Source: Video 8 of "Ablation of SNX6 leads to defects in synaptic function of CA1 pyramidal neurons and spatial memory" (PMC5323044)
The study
The authors use mice lacking SNX6 in the central nervous system, and cultured hippocampal neurons, to ask what SNX6 does there. SNX6 was already known as an adaptor linking cargo vesicles to the dynein-dynactin motor. One protein they follow is Homer1b/c, a scaffold protein of the postsynaptic density.

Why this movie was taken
It is one of a set of live recordings pairing Homer1c with different vesicle markers. This is a dendrite of a wild-type (Snx6+/+) cultured mouse hippocampal neuron expressing mEmerald-Homer1c (green) and Rab7-RFP (red; Rab7 marks late endosomes). A companion movie shows a Snx6 knockout neuron; the labels do not give genotype, so wild-type comes from the caption and file order. Panels, top to bottom: merge, mEmerald-Homer1c, Rab7-RFP. Imaged by TIR-FM at 37°C; the caption gives 2 frames/s, and the printed clock runs from 0 to 151 s. Scale bar 1 µm. The direction of the cell body is not stated.

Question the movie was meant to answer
How do Rab7-labelled and Homer1c-labelled structures behave in the dendrite, and how do they relate to each other?

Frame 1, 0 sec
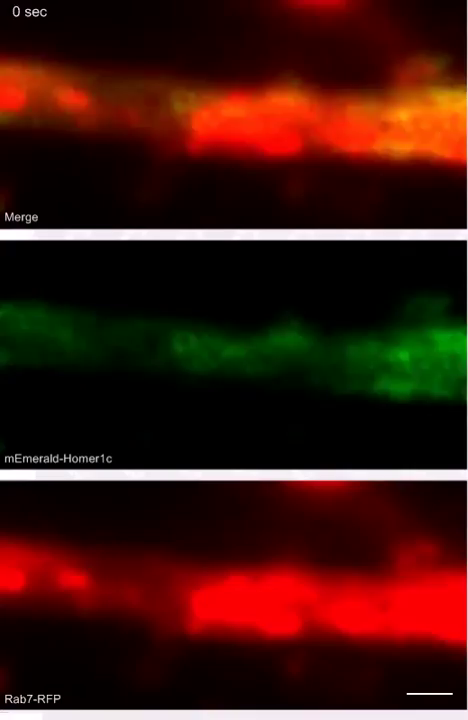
Late endosomes carry endocytosed receptors and membrane along dendritic microtubules toward lysosomes, with Rab7 on their surface recruiting the motors and tethers. In other work, Rab7 recruits dynein through RILP and kinesin through FYCO1; because dendritic microtubules have mixed polarity, either motor can in principle drive movement in either direction [PMC10035078]. Homer1c has a different normal home: it is a cytosolic protein that assembles into the postsynaptic density, linking Shank to mGluR1/5 and IP3 receptors, and copies made in the cell body must somehow reach spines. The recording asks whether Homer1c in the shaft rides on, or moves separately from, Rab7 endosomes when SNX6 is present.

At the start, this dendrite holds late endosomes very unevenly. Rab7 fills the thicker stretch in crowded, merged masses too saturated to resolve single organelles, while the thinner stretch holds two separate endosomes. Homer1c is spread through the shaft as a weak haze with fine grains, densest at the thick end and in a low bulge of the mid-shaft, and no discrete Homer1c vesicle can be picked out. Both proteins extend into a short side protrusion, possibly a spine, but no bright postsynaptic cluster stands out. Their overlap in the thick stretch may simply reflect shared volume, so only joint movement would argue for association.

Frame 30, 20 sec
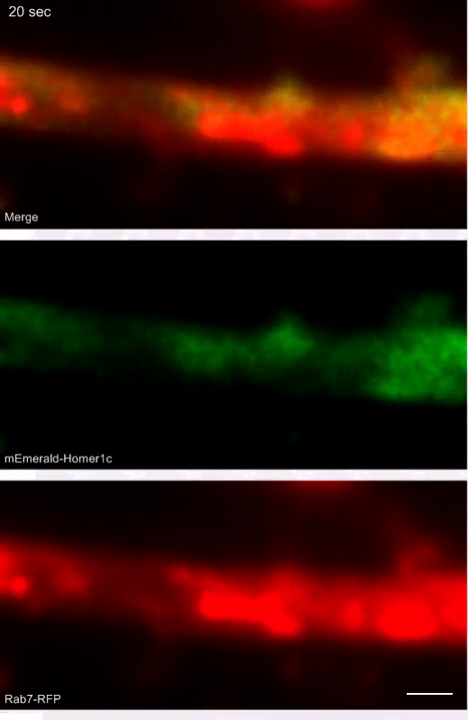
The crowded late endosomes are rearranging, and Homer1c barely follows. Between about 4 and 13 s, the Rab7 mass at the thick end draws back a little over 1 µm, opening a gap from its elongated neighbour; by 20 s a small separate endosome lies in that gap. This slow shift is probably intermittent motor pulling on clustered organelles, although general Rab7 dimming, likely bleaching, also exaggerates the separation. In the thin stretch, the endosome nearest the end resolves into smaller bodies, by fission or simply drifting apart, while the other barely moves. Between them and the mid-shaft mass, a small endosome on the bulge side of the shaft creeps about 1 µm from 6 to 14 s and stops against the mass, so single endosomes also join the crowd.

Homer1c stays around a low shaft bulge as Rab7 beside it fades, so that pool is not tied to the local endosomes. At the thick end, the border of the dense Homer1c pool shifts only 0.1–0.2 µm while Rab7 retreats; the faint Homer1c fringe in the gap thins further. Most of the dense pool therefore does not move with the Rab7 mass, and the thinning fringe could mean a loosely associated fraction, a change in dendrite volume or contact with the coverslip, or fading of the dimmest signal.

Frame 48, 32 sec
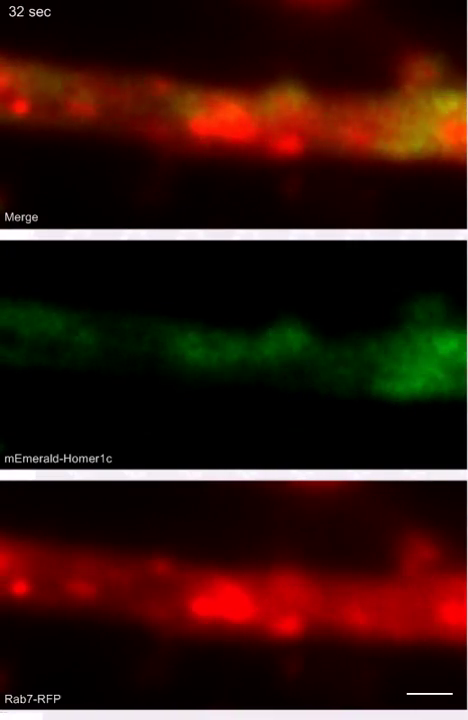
The late endosome at the thick end now travels away from Homer1c, the clearest separation of the two so far. Between about 24 and 28 s, its Rab7 body slides roughly 1 µm toward the thick end, and by 32 s only a bright part remains at the edge of view. That speed, a few tenths of a micrometre per second, fits motor-driven transport. A small Rab7 remnant lingers behind at 28 s and is then lost, perhaps a fragment or a separate endosome. The dense Homer1c region keeps its position and its edge, so most of it is not cargo on this endosome; the earlier shared retraction was probably not due to attachment, although a small bound fraction could go unseen in the haze.

Farther along, the elongated Rab7 structure separates into a large rounded body and a small one that stays beneath the Homer1c bulge. This could be fission, or two touching endosomes parting. Homer1c at the bulge does not follow the larger body.

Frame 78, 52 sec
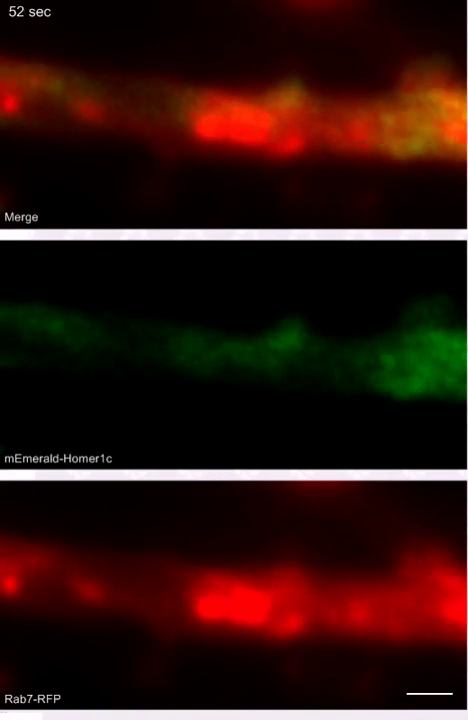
The late endosomes now combine slow jostling in the mid-shaft cluster with arrivals from the thin stretch, while Homer1c stays in place. From about 36 to 43 s, a faint Rab7 carrier leaves the thin end, runs about 3.3 µm along the shaft at roughly 0.5 µm/s, passes a stationary endosome and disappears into the edge of the cluster. That steady one-way run is probably motor-driven. A small endosome on the bulge side of the shaft then creeps about 0.3 µm and is lost against the cluster by 49 s.

Over the same interval the large rounded endosome lengthens and creeps about 0.3 µm toward its small neighbour across the shaft from the Homer1c bulge, narrowing the gap that had opened. By 52 s it looks two-lobed, so it is probably a cluster rather than one organelle, perhaps enlarged by the newcomers; contact is not evidence of fusion. Its slow creep suggests tethering, crowding or opposed motors.

Two endosomes in the thin stretch shift about 0.2 µm in opposite directions, so the dendrite is not simply drifting. At the thick end, Rab7 strengthens again at the edge of view by 52 s, perhaps an endosome returning. Homer1c mainly dims, probably through bleaching; no Homer1c spot accompanies the running carrier and neither pool follows the movements, again pointing to a largely independent shaft pool.

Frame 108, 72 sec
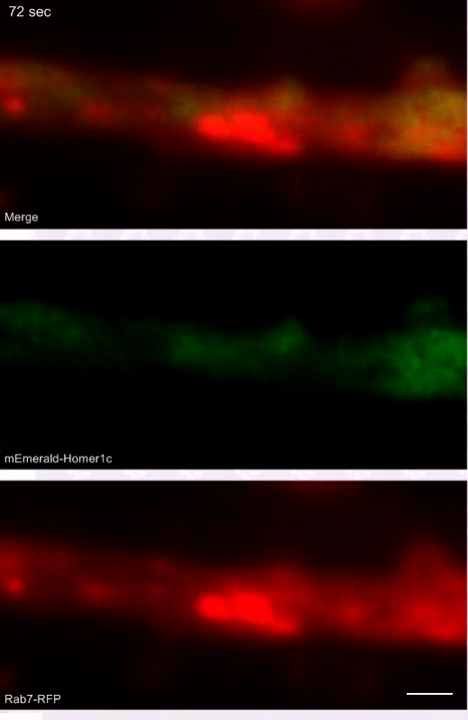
The late endosome cluster in mid-shaft rearranges without travelling, and Homer1c beside it stays put. The large two-lobed body resolves into two rounded lobes at 59 s, blurs together at 62 s and separates again by 65 s. One lobe then tilts to meet the small endosome across the shaft from the Homer1c bulge, leaving an oblique chain of three by 72 s. Keeping distinct lobes through repeated contact supports a tethered or crowded cluster over one fused organelle. Short, opposing motor pulls could produce this jostling.

From about 56 to 65 s, a faint Rab7 body emerges from the bulge side of the cluster and moves roughly 0.7 µm toward the thin stretch, then turns back by 69 s. It emerges where the small endosome merged earlier, so it may be that organelle leaving again, which would mean it had docked rather than fused; a tubule pulled from the cluster is also possible.

At the thick end, the large endosome leaves the edge of view by about 58 s. A smaller Rab7 body moves in along the lower side of the dense Homer1c region, about 0.5 µm from 57 to 63 s, and then slips back. Homer1c mainly dims, while its bulge and dense region persist, so these pools still look independent of endosome movement.

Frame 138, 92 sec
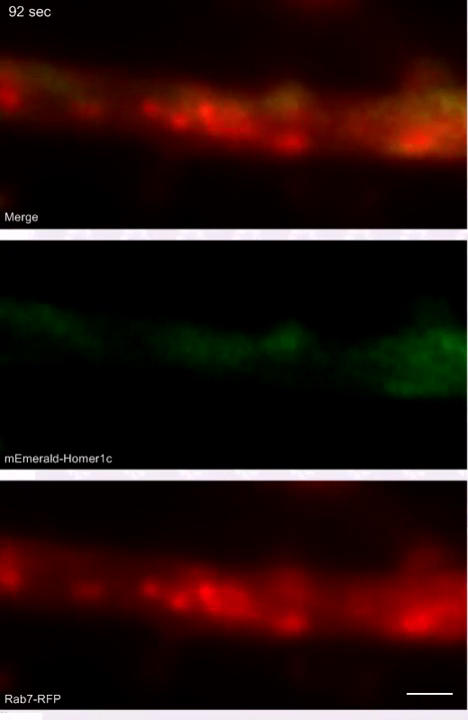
The crowded late endosomes in mid-shaft now break out of their cluster, while Homer1c stays behind. From about 81 s the large lobe, and from 85 s the one ahead of it, move toward the thin stretch, covering roughly 1.2 and 0.7 µm by 92 s; the large lobe leaves a smaller bright body in front and a dim remnant behind. The member across the shaft from the Homer1c bulge hardly moves. This supports a loosely held cluster whose members can be pulled away separately, though fission or exit from the TIR-FM layer could also explain the dimming.

From the opposite direction, a small endosome enters at the thin end near 78 s, slides past two stationary endosomes without stopping, and covers about 2.5 µm between 80 and 89 s. At roughly 0.3 µm/s, this is probably motor-driven. On reaching the leading lobe it turns round and moves back about 0.2 µm ahead of that lobe by 92 s. The reversal on contact could mean that it is pushed or becomes linked to the outgoing group, or that its own motors switch.

Rab7 brightens again below the dense Homer1c region at about 91 s. Homer1c's bulge and dense pool persist, and no Homer1c rise accompanies the incoming endosome along its path, so any Homer1c it carries is well below the bulge's brightness.

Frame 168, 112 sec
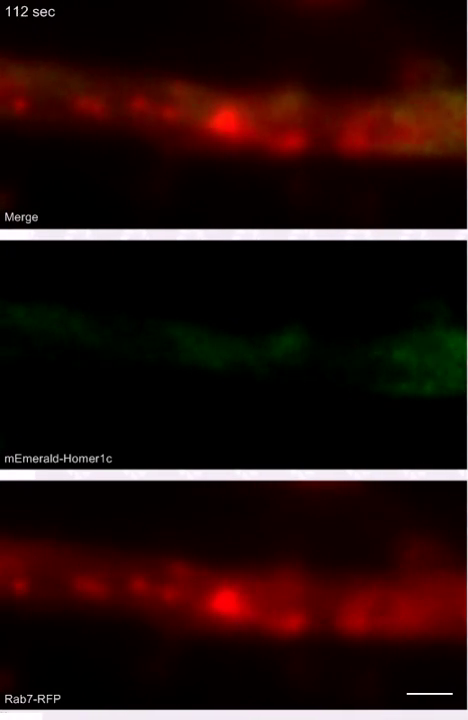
The late endosomes now move both ways, and one leaves the dense Homer1c region without pulling it along. Between about 92 and 99 s, the Rab7 body at its lower edge travels roughly 1.5 µm into the Homer1c-poor gap, then stalls about 0.9 µm short of the endosome across from the bulge. At about 0.2 µm/s this fits a motor-driven run. The Homer1c border moves by less than 0.1 µm, strengthening the case that most of it is not cargo. The stalled body fades, and at 109–112 s Rab7 brightens about 0.4 µm back toward the Homer1c region, either the same endosome slipping back or another taking its place.

In mid-shaft, two small endosomes creep toward the thin stretch until about 102 s, then shift partway back, roughly keeping their spacing. The brighter body behind them reverses too, moving about 0.5 µm, and between 105 and 109 s becomes a larger, much brighter spot as it meets the dim remnant. Overlap or fusion is likely, though movement deeper into the TIR-FM field could contribute. The shared reversal suggests that these organelles are linked or share a track. The endosome across from the bulge stays put, so this is not whole-dendrite drift. Homer1c shows no matching bright spot there, and its bulge persists as it dims.

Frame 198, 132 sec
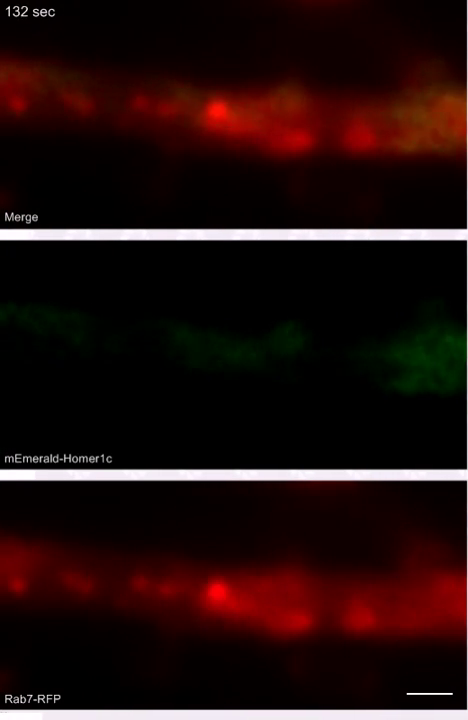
Late endosomes now show two modes at once: a slowly reshaping mid-shaft group and one fast transit along almost the whole visible dendrite. A compact bright Rab7 endosome appears in the thin stretch at 125 s and can be followed second by second past the two small endosomes at 126–127 s, over the bright mid-shaft body at 128 s, beside the Homer1c bulge at 129 s and into the dense Homer1c region at 130 s; by 131 s it has gone, probably out of view or out of the TIR-FM layer. It covers about 7.6 µm at roughly 1.4 µm/s toward the thick end, which fits processive motor transport and shows that the jostling group does not block the shaft. Homer1c does not rise along its route, although fading would now hide a carrier much dimmer than the bulge, and neither Homer1c pool leaves with it. Passing close by does not visibly load the scaffold.

In mid-shaft, the bright body and the two small endosomes ahead of it creep toward the thick end and then lurch back together by 0.4–0.6 µm at 123–125 s, again as if linked. The bright body shrinks, while an oblique Rab7 band comes to link it to the endosome across from the bulge. This could be a tubule or unresolved neighbours spreading out, and it weakens the earlier case for fusion. The endosome in the Homer1c-poor gap becomes compact but stays stalled, while the dense Homer1c region holds its place.

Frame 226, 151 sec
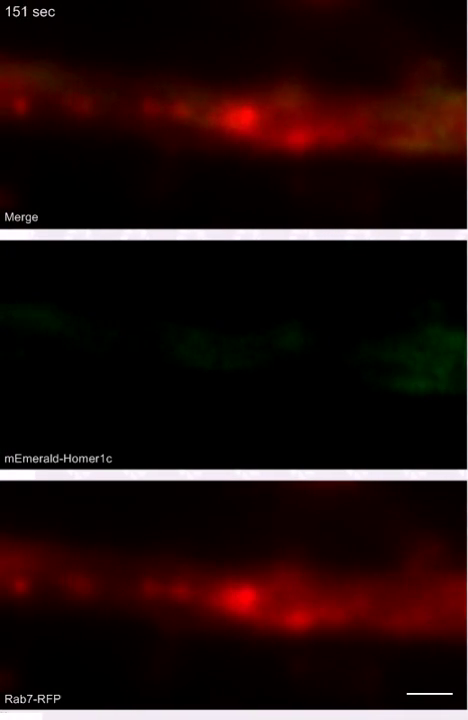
Another late endosome crosses the dense Homer1c region without taking it along, and the mid-shaft group shifts again. From 135 to 139 s a Rab7 body enters at the thick end and passes about 1.8 µm through the dense Homer1c pool at roughly 0.5 µm/s, probably by motor transport. It stops behind the stalled endosome in the gap, where it spreads and fades. As it approaches, the stalled endosome moves about 0.5 µm toward the one across from the bulge between 136 and 141 s, then dims. The newcomer may have pushed it, or both may have moved on the same track; the dimming could be spreading, dividing or leaving the TIR-FM layer.

In mid-shaft, the bright Rab7 body moves about 0.5 µm toward the thick end from 135 to 141 s, and the two small endosomes ahead of it follow at 139–142 s. The small pair then slips back while the bright body stalls. The endosomes across from the bulge and in the thin stretch hardly move, so this is local, perhaps reflecting a shared track or tethers. The bright body dims and by 147 s is larger and brighter again, which fits overlapping neighbours or movement in depth better than a single fusion.

Homer1c's bulge and dense pool fade further, probably by bleaching, but keep their places. Throughout this recording, most shaft Homer1c behaves independently of Rab7 endosomes; a small, transient bound fraction could still be hidden in the haze.

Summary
Late endosomes move along dendritic microtubules by dynein and kinesins, which other work shows can go either way on mixed-polarity tracks [PMC10035078]. Homer1c is a scaffold that assembles into postsynaptic densities. At 0 s, Rab7 endosomes crowd the thicker shaft and Homer1c forms a haze. Rab7 masses separate from about 4 s, and an endosome leaves toward the thick end at 24–29 s. A faint carrier runs 3.3 µm from the thin end into the mid-shaft cluster at 36–43 s. The cluster jostles until about 81 s, its lobes parting and touching again, then moves apart toward the thin stretch; an endosome arriving from the thin end at 80–89 s meets it and turns back. Another leaves the dense Homer1c region at 92–99 s at about 0.2 µm/s. One endosome then crosses 7.6 µm at 125–130 s, about 1.4 µm/s, and another enters through the dense Homer1c region at 135–139 s. These runs are probably motor-driven. By 151 s the mid-shaft group has shifted locally and stalled. Homer1c keeps its bulge and dense region throughout while dimming, probably mainly by bleaching.

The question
The movie answers partly. Rab7 endosomes stall, jostle and make intermittent runs both ways at about 0.2–1.4 µm/s, whereas Homer1c stays as broad, nearly stationary pools. The two share the shaft but mostly do not move together. The clearest evidence is the endosomes leaving the dense Homer1c region at 24–29 s and 92–99 s and those entering it at 130 and 135–139 s, all without shifting it. Homer1c also does not rise along the paths of the runs at 36–43, 80–89 and 125–130 s. In the first two, a spot half as bright as the bulge would have shown; later, fading hides dimmer ones. At 4–13 s only the faint Homer1c fringe thinned as Rab7 retreated, so that event is weak evidence for association. Discrete Homer1c carriers were not resolved, so a small bound fraction cannot be excluded, and one wild-type dendrite says nothing about the role of SNX6.

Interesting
1. Mid-shaft endosomes part, touch and brighten reversibly (59–72 s, 105–147 s), and a trio reverses together at 102–108 and 123–125 s. This could be a tethered cluster or a shared track with brief contacts rather than full fusion. Moderately confident of clustering, unsure about fusion. Super-resolution imaging, photoactivated Rab7 to follow single organelles, and a luminal content-mixing assay would separate these.

2. One endosome stays on the opposite side of the shaft from the Homer1c bulge, about 1 µm away, drifting only about 0.3 µm along the dendrite from roughly 23 to 151 s while neighbours move and a fast endosome passes. The bulge might be a shaft synapse or emerging spine that organises a local anchor, but the distance makes direct holding unlikely and chance is possible. Residence is clear; anchoring is a guess. Add a presynaptic marker, compare many bulges with random shaft sites, and depolymerise actin.

3. Homer1c pools nearly keep their borders beside a Homer1c-poor gap despite dimming; the dense border recedes only a few tenths of a micrometre as the gap fades to nothing. They could be a slowly exchanging scaffold, or simply thicker dendrite or closer contact with the coverslip. Persistence is clear, cause uncertain. A cytosolic fill would correct for volume, and FRAP would measure exchange.

